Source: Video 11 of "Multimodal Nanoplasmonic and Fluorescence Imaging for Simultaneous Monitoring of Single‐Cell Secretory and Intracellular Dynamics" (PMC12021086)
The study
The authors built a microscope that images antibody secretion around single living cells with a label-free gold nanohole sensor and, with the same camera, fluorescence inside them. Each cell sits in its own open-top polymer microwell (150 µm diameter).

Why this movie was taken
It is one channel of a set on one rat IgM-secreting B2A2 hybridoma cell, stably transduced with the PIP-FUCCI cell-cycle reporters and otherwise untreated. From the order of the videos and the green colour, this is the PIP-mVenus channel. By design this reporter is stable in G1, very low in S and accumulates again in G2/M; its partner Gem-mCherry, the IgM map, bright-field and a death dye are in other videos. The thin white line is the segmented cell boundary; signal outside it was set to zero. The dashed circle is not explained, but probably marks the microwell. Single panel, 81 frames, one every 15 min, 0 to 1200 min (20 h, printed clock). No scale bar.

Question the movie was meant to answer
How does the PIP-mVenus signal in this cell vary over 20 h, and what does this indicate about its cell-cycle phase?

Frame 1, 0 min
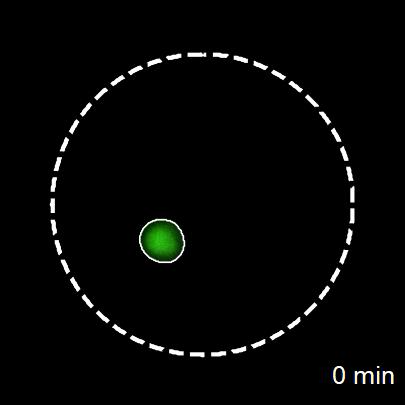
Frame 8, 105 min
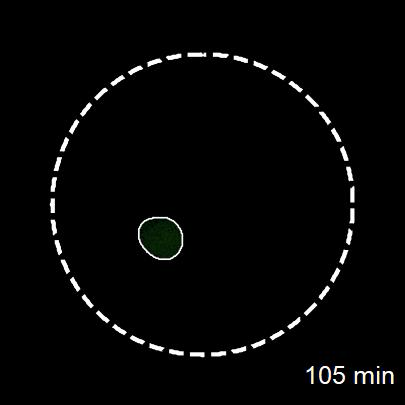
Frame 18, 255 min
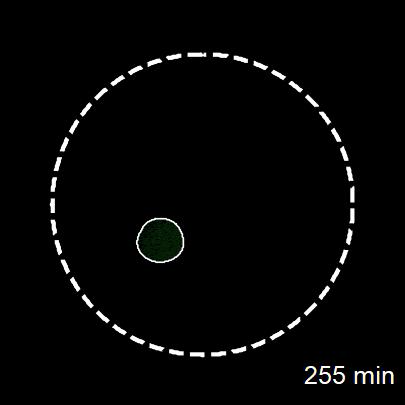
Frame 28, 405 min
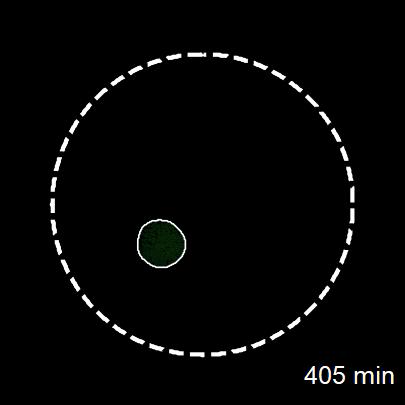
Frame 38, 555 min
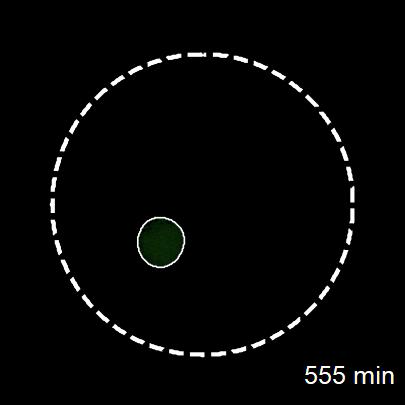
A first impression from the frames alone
The cell becomes more mobile at about the time PIP-mVenus begins its fast recovery. Seen: by eye on the contact sheets, the cell centre stays within roughly 1-2 µm of one spot through late G1 and S phase. From about 645-705 min it jumps back and forth by up to 3-4 µm between frames, and this continues to the end. The lobe and the clear side-switching of the nuclear peak also belong to this later period. The earlier notes describe single steps but not this change of regime near the inferred S/G2 boundary. Established: in adherent cells, integrin adhesions strengthen in S phase and weaken in G2 under CDK1 control. Inference: this weakly adherent hybridoma cell may loosen its hold as it leaves S phase, so that it rolls or is jostled. A time-dependent cause is equally possible in one cell, such as ageing of the capture surface, medium flow, stage repositioning error or cumulative light stress.

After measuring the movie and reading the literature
One antibody-secreting cell wobbles more after six hours
One antibody-making cell rocks about its spot two to three times more strongly after about six hours, some hours before the fast recovery of its cell-cycle reporter, and two other cells filmed for six to seven hours show no such rise.

First, what is missing or contrary. The rise is in 1 of 3 cells tracked. The other two show none, but neither covers 7-20 h undivided, so clock time, light dose and surface ageing after 7 h cannot be tested. Adhesion was not measured.

In the one cell, the increase is real. Its outline was tracked in every frame and is the same in bright-field, where dust on the chip gives a fixed reference. The median displacement per 15 min rises from 0.7 um in the first six hours to 1.6 um, then about 2-3 um, while the dust moves under 0.1 um. A tracker that ignores the drawn line and follows the dark cell interior also rises, less and more gradually (0.76 to 1.79 um), so changes of outline account for part of the effect. Magnified frames show the cell body shifting.

It is not migration. Successive displacements reverse each other and mean squared displacement hardly grows with lag: the cell rocks about one place.

The noted timing is wrong. Without using the reporter, both trackers break at 360 min, with intervals of 285-465 and 315-480 min. A linear rise fits the interior tracker equally well. A break at 645 min or later is excluded under the step model. PIP-mVenus leaves its floor at about 450 min, where the authors start G2/M, and rises fast from about 600 min. The break is therefore hours before the fast recovery, but a coincidence with the authors' G2 start cannot be excluded.

The S/G2 idea fails its one available cross-check. The dividing cell of Fig 4f goes from S through G2 to mitosis with no rise: 0.88 um in S, 0.53 in G2/M. That apparent fall is not significant (p=0.12) and the interior tracker shows no trend, so I claim only absence of a rise. The Fig 2 cell stays near 0.5 um.

Cause is open. I favour a time- or growth-dependent loosening of this cell. Its G2/M lasts about 12.5 h without division, so it may also be atypical or stressed. Freeing by secreted IgM is weakened, because both other cells had strong IgM halos without moving more.

Adhesion loss in G2 is established in adherent cells (PMC6122981); the same group reported negligible motion in three hybridomas (PMC10365996). The source paper masks movement and, in everything I could open, does not plot it; supplementary images could not be displayed. The masked zone grows as the cell wobbles; any effect on the reported G2/M secretion rate is untested. Overall: a real, ordinary, mis-timed trend in one cell.

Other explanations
1. Adhesion loss at S/G2 (first reader), about 15%. For: the break interval includes the authors' G2 start at 450 min; known in adherent cells (PMC6122981). Against: best break is earlier; 1 of 1 other cell followed from S through G2 to mitosis shows no rise. One cell cannot exclude it.
2. Abnormally prolonged G2/M or a stressed cell, about 10%. For: this cell spends about 12.5 h in G2/M without dividing, against about 4.5 h in the dividing cell by the Fig 4f colour bar (3 h in the text). Against: wobble begins before or at G2 start. SYTOX stayed weak by the paper (legend). Light stress not tested.
3. Secreted IgM fills capture sites and frees the cell, about 5%. For: near-cell IgM half maximum 255 min, 90% at 540. Against: 2 of 2 other cells build a strong IgM halo by 6 h with no rise; surface IgM not measured.
4. Medium motion on a loose cell, about 12%: stage moves then about 1 s settling. Isotropic steps show no stage axis. Not testable.
5. Outline-shape change or segmentation noise as the whole effect, about 5%: the interior tracker also rises.
6. Stage or registration error, <2%: dust is still.

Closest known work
Nearest in setting: PMC10365996 (opened), same group, plasmonic microwells; reports negligible MSD (0.95-1.85 um2) in 3 hybridoma cells and masks motion cumulatively. Same: platform, low mobility. Differs: IgG cells, no change over time or phase. Here lag-1 MSD rescaled from a check is about 1.2 um2 early, 6.2 late (their lag unknown). Left as new: only that one IgM hybridoma cell's bounded wobble grows over hours.
Nearest in idea: PMC6122981 (opened), adhesion area rises in S, falls in G2 in adherent HeLa/U2OS; differs in cell type and measurement. PMC3875446 (opened), S/G2/M cancer cells faster than G1 in vivo (1.39 vs 1.09 um/min, n=379, 259); true migration, S and G2 lumped, so not a test of S/G2. PMC7349263, PMC6303304, PMC12803211: search openings only, not opened.

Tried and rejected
Rejected: registration drift (dust <0.1 um); mask-area jumps as cause (rho 0.18, p=0.10); migration; break at 645-705 min; dashed circle as scale (inside the well). Narrowed on checking: my earlier statement that the dividing cell becomes quieter (not significant by phase, not seen by the dark tracker), and that the break precedes G2 (interval includes 450 min). IgM release lowered, since both other cells had IgM halos without a rise. A check failed and was replaced by; a check showed the docx figures cannot be viewed.

